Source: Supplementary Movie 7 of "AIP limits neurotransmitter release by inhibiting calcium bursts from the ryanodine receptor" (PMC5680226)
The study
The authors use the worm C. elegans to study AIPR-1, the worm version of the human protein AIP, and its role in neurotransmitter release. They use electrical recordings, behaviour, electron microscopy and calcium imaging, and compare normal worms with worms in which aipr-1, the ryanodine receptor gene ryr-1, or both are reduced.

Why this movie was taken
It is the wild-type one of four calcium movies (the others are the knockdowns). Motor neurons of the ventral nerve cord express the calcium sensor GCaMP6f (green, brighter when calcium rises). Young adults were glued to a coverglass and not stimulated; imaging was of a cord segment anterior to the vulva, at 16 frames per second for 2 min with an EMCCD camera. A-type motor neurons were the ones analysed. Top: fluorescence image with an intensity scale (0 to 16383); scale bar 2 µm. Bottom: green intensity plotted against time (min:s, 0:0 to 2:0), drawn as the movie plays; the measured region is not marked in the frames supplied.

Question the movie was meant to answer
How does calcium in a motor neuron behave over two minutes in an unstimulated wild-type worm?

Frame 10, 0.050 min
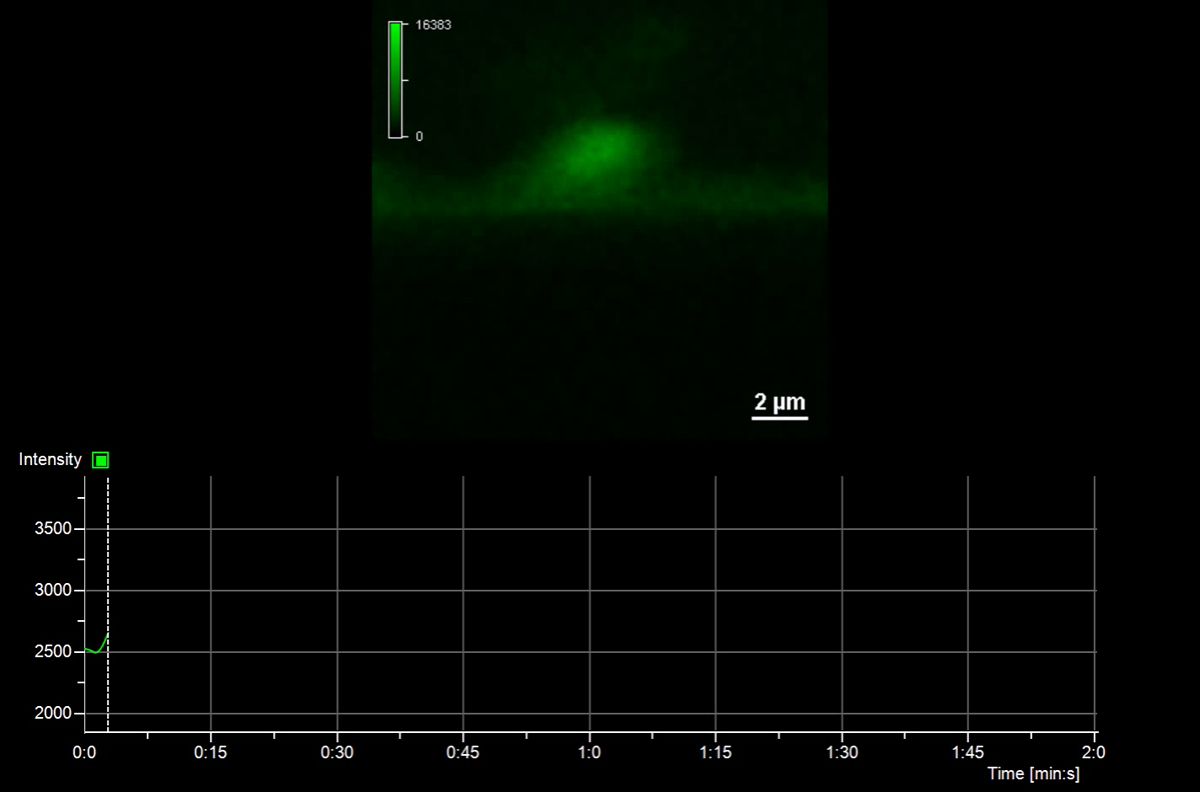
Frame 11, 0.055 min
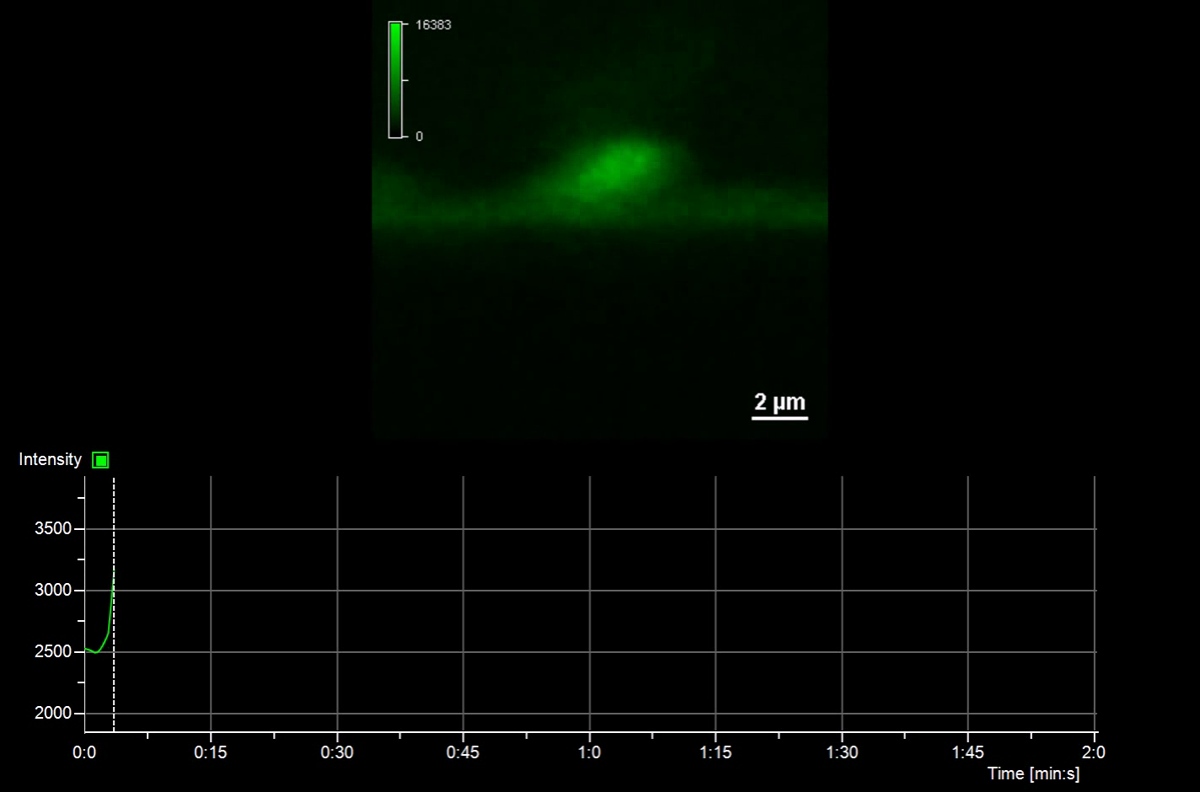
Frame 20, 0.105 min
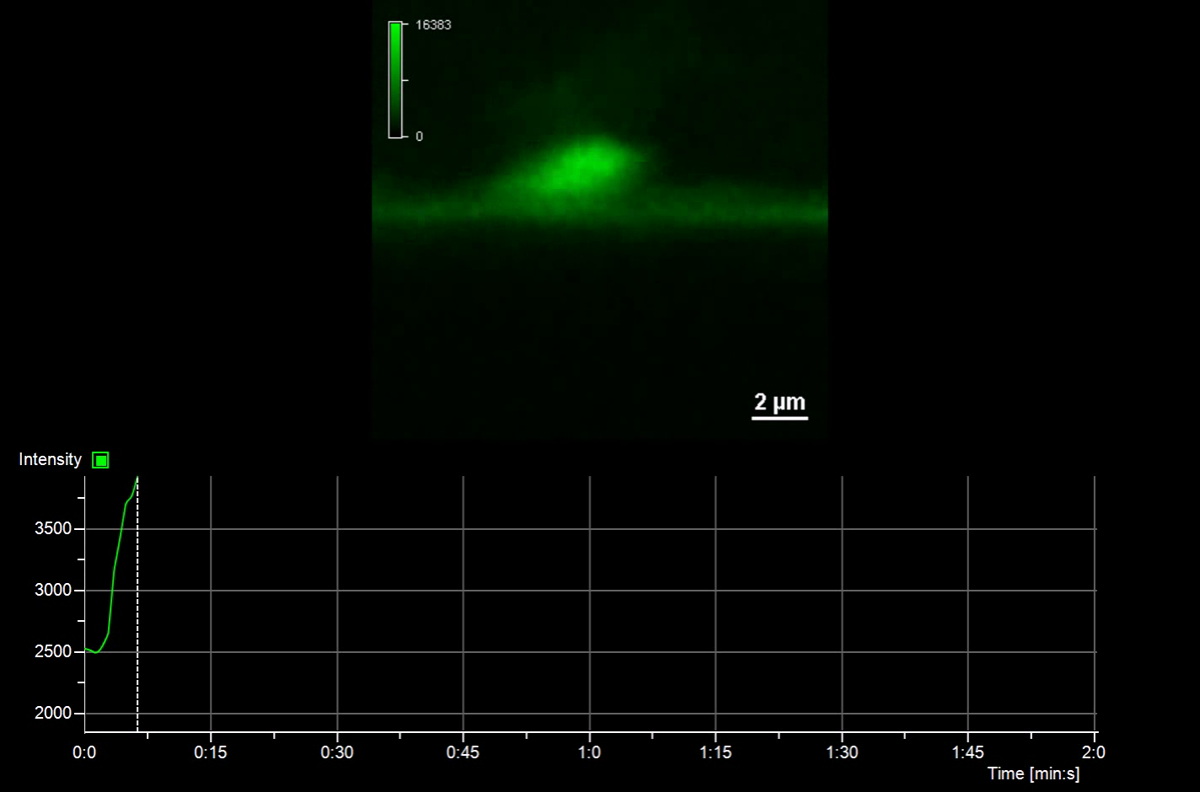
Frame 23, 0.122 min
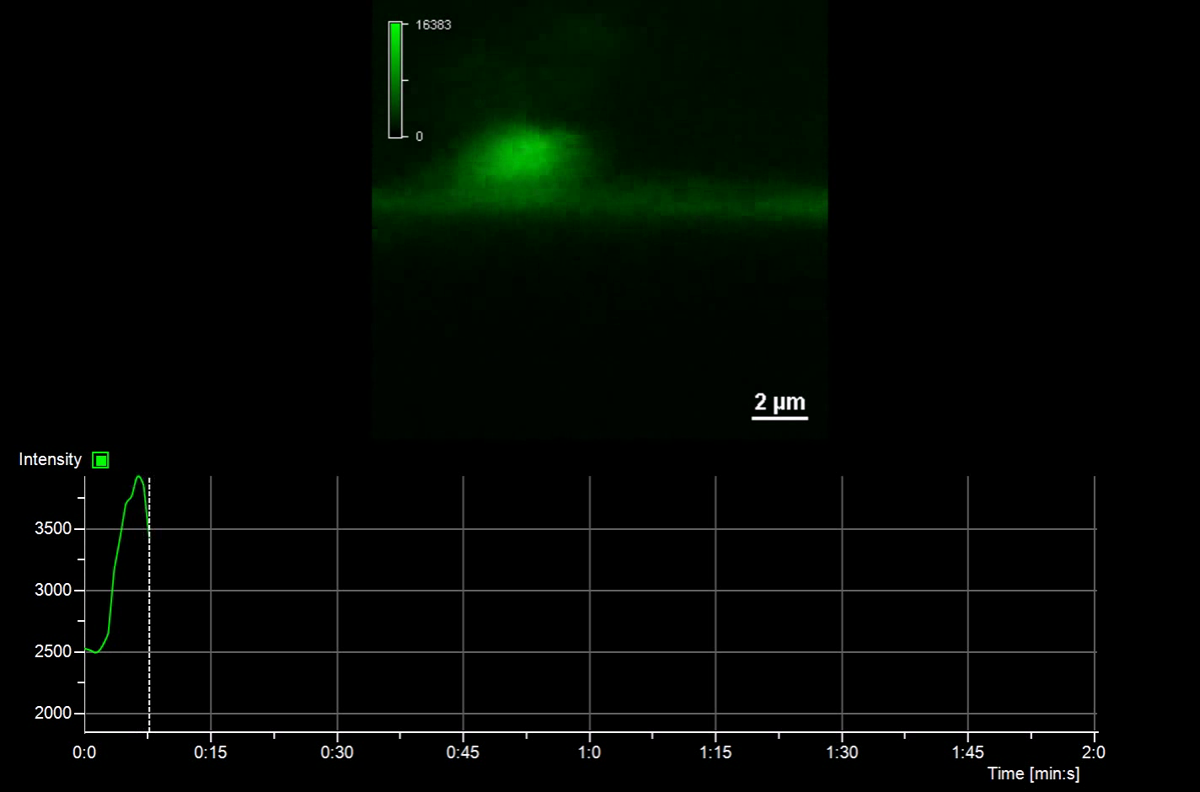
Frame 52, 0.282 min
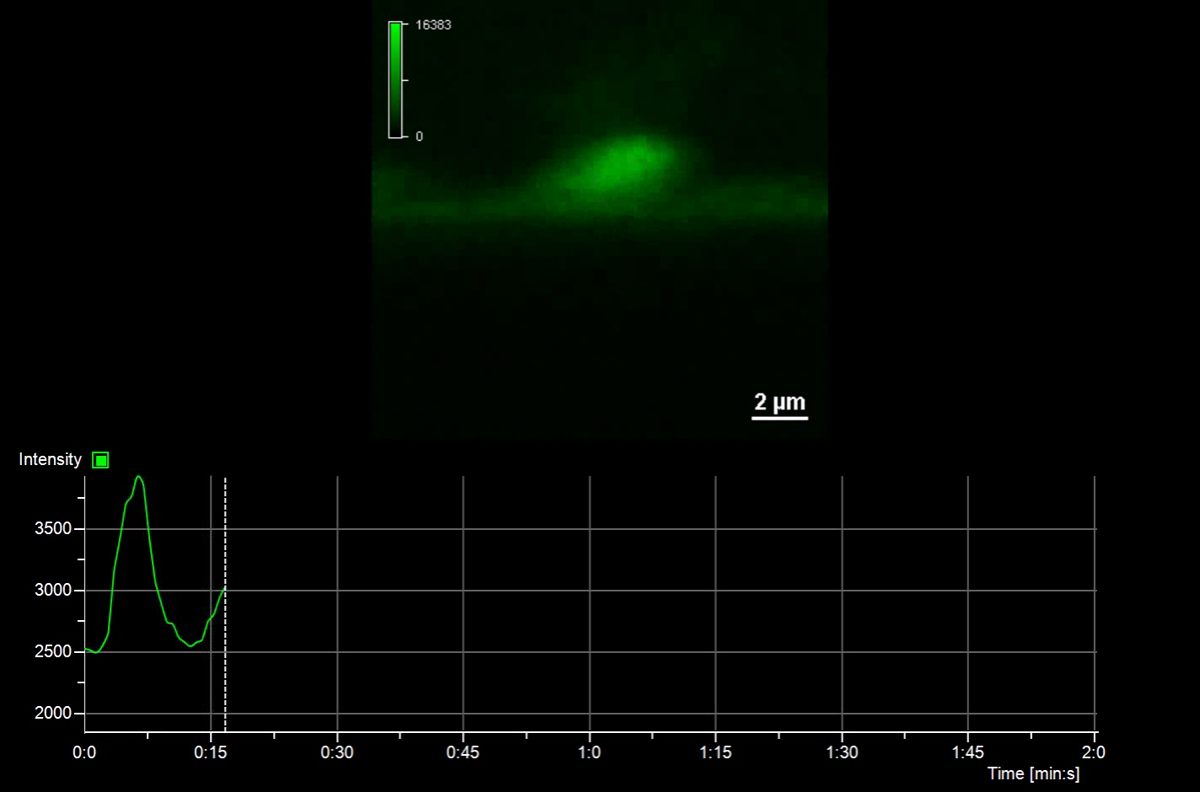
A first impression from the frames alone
Calcium follows a repeatable phase of the tissue stroke, so the same posture carries very different calcium. In each clear event the soma is first carried to one extreme along the cord and slants. GCaMP6f signal then climbs while the soma travels back, and falls as the soma reaches the other side and rounds (0.055-0.105-0.122 min, 0.442-0.453-0.459, 1.028-1.083-1.116, 1.448-1.481-1.541; the 17.5 s event is sampled less fully). Signal therefore seems to follow direction or phase of movement rather than position. Frames with similar slanted posture differ widely: about 3100 at 0.055 min, about 3000 at 0.282, about 2100 at 0.381-0.398, and about 2160 at 1.448. Posture alone cannot set brightness. A motor neuron driving the return stroke, stretch feedback from the opposite bend, or a shared command could each give a fixed lag. Correlation in one cell cannot choose between them, and a focus change that depends on stroke direction is still possible.

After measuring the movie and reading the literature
Motor neuron calcium rises with tissue strokes
In one glued worm, all five clear brightenings of a motor neuron came as the tissue swung to one side and back, but the delay varied several-fold, some swings brought no rise, and the movie cannot tell cause from effect.

A motor neuron in a glued worm is still carried back and forth by the body. Does its calcium keep step? Two tests that would settle cause, a calcium-insensitive channel and a muscle block, cannot be run on this movie, so only the timing is judged here.

The movie contains 174 distinct images 0.7 s apart. Tracking the soma shows strokes of up to about 4 um. In 5 of 5 named events signal against position circulates in one sense, beyond time-shifted controls, in both the plotted trace and a soma-following disc, and still so without the largest event. Frames with the same slanted shape range from about 2040 to 3070. Position along the cord alone does not set brightness.

The stronger claim, a repeatable phase with a fixed lag, fails. Peaks follow the right extreme by 0.6 to about 4.2 s. Two further strokes have coincident small peaks, two have none following, and 3 of 10 stroke windows circulate backwards. Outside the five events the loop is not significant. Brightness starts rising around the rightward jump rather than only on the return.

How much is artefact? The plotted trace behaves like a large fixed box that includes the cord (r = 0.998), and an abrupt focus change barely moved it. In the ryr-1 knockdown, movement outside the main event gives no loop in the soma disc (z = 0.2), which argues for real calcium in the large wild-type events. But a wide ellipse in the same movie does loop (z = 3.6), so a wide region is not safe. Small events and the 23 s dip during a 55-pixel jump may be optical. Position, height and shape explain half the detrended variance in-sample, a quarter when held out, and velocity adds almost nothing: "direction rather than position" holds for position along the cord, not for posture in general.

Mechanism is untested. Decay near 2 s could make a posture-locked drive look lagged, though this fits wild type weakly. Shared motor activity in a partly restrained worm is the best account (about 60%, inferred).

Of three other movies one, aipr-1 RNAi, repeats the loop clearly, in the opposite image direction with orientation unknown; the others depend on single events or on the measure. The paper plots what appears to be this trace in Fig. 5a, including the dip, and I found no movement analysis. A-type calcium in phase with bends is known in free worms, as are AS calcium leading bends by about 2 s and calcium change correlated with reversal velocity. What is left is a loose version in one restrained worm: a new case of a known kind, mainly a caution.

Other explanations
1. Output of this neuron drives the return stroke (about 15% as sole cause). For: leftmost position follows the signal peak by 0.8-2.7 s in 5 of 5 events. Against: strokes continue in ryr-1 RNAi with little signal; rightward jump precedes or accompanies onset in 4 of 5 events; 57 s stroke without an event.
2. Stretch or proprioceptive drive smoothed by slow decay (about 10% alone). For: decays of 1.4-2.6 s can turn position into an apparent lag, so hysteresis does not exclude a posture-locked drive; in ryr-1 RNAi low-passed x gives r = 0.68 in the ellipse. Against: in wild type tau 2-5 s gives 0.31-0.40 (null 95% 0.38); similar strokes give very different signals.
3. Focus, rotation or region artefact accounts for the whole loop (about 15%). For: no reference channel; ryr-1 ellipse loop; position, y and shape give in-sample R2 0.52 of detrended log signal and velocity adds 0.01, though shape measures may themselves depend on brightness; the 23 s dip of about 12% with a 55 px jump may be such an artefact. Against: no loop in the ryr-1 soma disc without its main event; block-held-out R2 only 0.24; size of large events.
4. Chance alignment of two rhythms: disfavoured by shift tests, which rest on about ten strokes in one worm.

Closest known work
Nearest: PMC3182168 (Faumont 2011; opened). VA4, VB5, VC3 oscillate in phase with ventral bends and DA4 with dorsal bends in freely moving worms, with a GFP movement control; it notes motor neurons in semi-restrained animals did not oscillate. Same: A-type calcium locked to movement. Differs: freely moving, bend angle, ratiometric. Left as new: a loose, stroke-by-stroke variable relation in a partly glued worm.
PMC6173582 (AS motor neurons 2018; opened): AS6 precedes maximal vulva bending by about 2 s, AS7 coincides, r about 0.3. Differs: AS class, crawling.
PMC5780044 (Gao 2018; opened): A-type oscillators; speed of calcium change correlates with reversal velocity from VA11 soma displacement, ratiometric; sporadic activity in glued controls. Differs: velocity analysis in crawling, ablated animals.
PMC5364397 (opened): VA5 current bursts correlate with muscle calcium. Differs: dissected, no displacement.
PMC9518861 (opened): motion artefacts in moving-worm fluorescence seen with calcium-insensitive proteins; same caution.
PMC8966088 (opened): rhythmic A-neuron output currents; no displacement analysis in passages read.

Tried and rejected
Near-identical frame groups are an export effect. Region escape: disc and plotted trace agree about the events. Focus: cord width and an internal focus step. Low-pass of position: weak in wild type. Left against right cord timing: at or below the sampling step mostly, inconsistent, no wave direction concluded. First velocity regression was dominated by slow decline; redone detrended with block hold-out. The "44% rise" at 57 s in a check is the next event. Tracker failures at two points in Movie 8 interpolated; Movie 8 nears display saturation early, but its loop holds after 50 s (z = -6.3). A first claim that ryr-1 RNAi repeats the loop was narrowed by a check.

